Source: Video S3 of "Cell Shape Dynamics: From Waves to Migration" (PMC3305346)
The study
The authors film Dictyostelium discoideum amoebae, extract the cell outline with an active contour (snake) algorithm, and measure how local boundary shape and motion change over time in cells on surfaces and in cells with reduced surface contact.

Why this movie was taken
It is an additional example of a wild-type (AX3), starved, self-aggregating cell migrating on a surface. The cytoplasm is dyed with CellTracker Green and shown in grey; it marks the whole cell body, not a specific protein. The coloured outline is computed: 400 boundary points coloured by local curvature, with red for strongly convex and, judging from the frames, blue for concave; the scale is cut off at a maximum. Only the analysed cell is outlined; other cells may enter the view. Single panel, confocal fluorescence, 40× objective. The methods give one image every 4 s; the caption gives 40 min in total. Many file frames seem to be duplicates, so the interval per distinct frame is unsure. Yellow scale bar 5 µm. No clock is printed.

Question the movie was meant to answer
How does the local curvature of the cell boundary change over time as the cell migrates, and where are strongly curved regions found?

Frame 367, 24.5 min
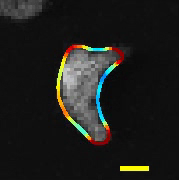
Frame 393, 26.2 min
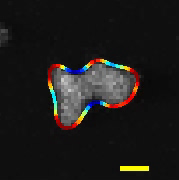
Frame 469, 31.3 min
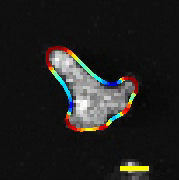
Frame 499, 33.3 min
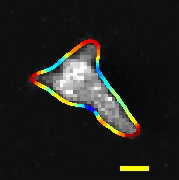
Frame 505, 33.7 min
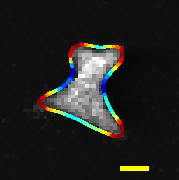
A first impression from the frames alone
Shape drifts from mostly two-ended to mostly three- or four-armed, with shorter maximal lengths. Up to about 23 min the sampled outlines are mostly spindles or single bends, with short multi-lobed interludes near 11.4, 13.5 and 20.5 min. From about 24 min most sampled outlines have three or four convex ends (25.1, 26.2, 27.4, 30.8, 31.3, 33.3, 33.7, 34.2, 36.5, 38.8, 39.2, 40.0 min). Peak length falls from about 24-25 µm (12-16 min) to about 18-19 µm (35-38 min). Inference: one front suppresses its rivals less well over time. This could be developmental drift, loss of a cAMP cue, or light/dye stress; chance in one cell is also possible. The notes describe each contest but not this trend, which would make curvature statistics non-stationary.

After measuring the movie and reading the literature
One amoeba shows more arms after 25 minutes
One crawling amoeba, two-ended for most of its first 25 minutes, then had three or more arms in about a third of frames, in four separate bouts; the cause was not tested, and single starved cells are already known to switch shape pattern every 10-20 minutes.

The cause was not tested and cannot be from this film: there is no front marker, no cAMP readout, no cell track, and no other wild-type movie that I opened reaches 25 minutes.

What is seen, in 1 of 1 long wild-type cell: shapes with three or more lobes fill 4% of frames before 24.5 min and 35% after. The order holds at every prominence from 0.3 to 2 um, and an independent grey-level segmentation gives 1, 20 and 50% for 0-11, 11-24.5 and 24.5-40 min. The four late bouts last 0.9-2.7 min, the four early ones 0.2-0.4 min.

What speaks against the reader's wording: two-ended shapes remain the majority late on, spindles return between bouts, and within the late part the multi-armed share falls (45, 35, 26%), so this is not a steady drift. Mean length does not fall over the film (P=0.85), and solidity is not significant. The first 11 minutes are a nearly still phase that inflates the contrast. From 11 min, with the split treated as chosen by eye, lobe count is not significant (P=0.30), though convex peak count is (P=0.013). No correction was made for several metrics.

Repeats: 0 of 4 movies opened show it clearly. At a lenient threshold S1 rises from 0 to about 20% by quarter and S7 ends at 14%, so a mild version there is not excluded; dyed aca- S8 stays flat over 45 min.

The best account is a spontaneous change of shape regime or chance clustering (about 55%). Maeda 2008 saw starved cells change shape pattern every 10-20 min. My correlation finds a rotation-like stretch at 18-24.5 min (about 33 degrees per min), but the late phase fits none of Maeda's named patterns, which counts against a simple match. A rival emerged on rechecking: after 24.5 min, arms are commoner when another cell or debris is in view (64% vs 21%, one-sided P=0.043). There is no such link at 11-24.5 min, and one of the four late bouts has no neighbour. cAMP loss, developmental drift and light stress remain untested; the abrupt brightening near 31 min follows the change by six minutes and so did not start it.

The source paper plots this cell in Figure S1, where added curvature bands after about 24 min can be seen, without comment in the passages read. What remains new is an arm-count description of one cell: an ordinary kind of variability, with the caution that one long film can mix regimes.

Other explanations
1) Neighbouring cells or debris (about 15%). For: within 24.5-40 min lobes are commoner with another object in view (64% vs 21%, one-sided circular-shift P=0.043); 3 of 4 late bouts overlap such visits. Against: no link at 11-24.5 min (8% vs 6%, P=0.37) or over 11-40 min (29% vs 16%, P=0.13); the 33.2 min bout has none. 'In view' includes debris and is not contact.
2) Loss of a steady cAMP direction (about 12%). For: self-aggregating cell; pseudopod contests last longer in shallow gradients in a model. Against: nothing here reads cAMP. Untested.
3) Developmental drift (about 4%). Against: late share falls 45-35-26%; spindles return. Untested in sister cells.
4) Light or dye stress (about 5%). For: cumulative exposure, outline area 99 to 109 um2. Against: no progressive bleaching, activity kept, dyed aca- S8 flat over 45 min (other strain). A 30-40% brightening at 30.5-31.3 min, source unresolved, comes 6 min after the change.
5) Outline or frame-choice artefact (about 5%). For: frames were picked near turns. Against: grey segmentation agrees, arms visible, no splice seen (lowest overlap 0.76 at 17.6 min). Dim rim outside the outline is higher at 11-24.5 min (1.2-1.4 vs 0.6-0.7 um2), partly debris, so early arms may be undercounted.
Remainder: unlisted causes.

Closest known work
Nearest: PMC2581918 (Maeda 2008, opened). Same: starved wild-type Dictyostelium, single-cell shape regimes of 10-20 min with spontaneous switching within 20-30 min. Differs: isolated cells, no chemoattractant, no arm counts. Left as new: only an arm-count description of one cell in a self-aggregating field entering a multi-armed regime, and its late phase does not match a named pattern. PMC9563996 (Moldenhawer 2022, opened): spontaneous reversible switching in single cells, but amoeboid to fan-shaped in an NF1 mutant. PMC12088397 (Alonso 2025, opened): model of pseudopod competition, no time trend. PMC2668753, PMC2920832 (abstracts only): splitting and de novo pseudopods. PMC3305346 (source, opened): plots this cell in Fig S1.

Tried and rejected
Film-wide shortening (P=0.85). Solidity fall at 24.5 min (not significant). Steady drift (late share falls). Duplicate frames (none). Splice or cell swap (not seen). Brightening as cause (too late). My earlier statement that neighbours do not match the change was too strong: a late-only association exists (P=0.043) and is now rival 1. Late phase as a clean Maeda rotation or oscillation pattern: not supported. Cell speed: not measurable, the crop follows the cell. S5 and S6 not opened (dilute-salt and cliff cells, 15 and 2.4 min).

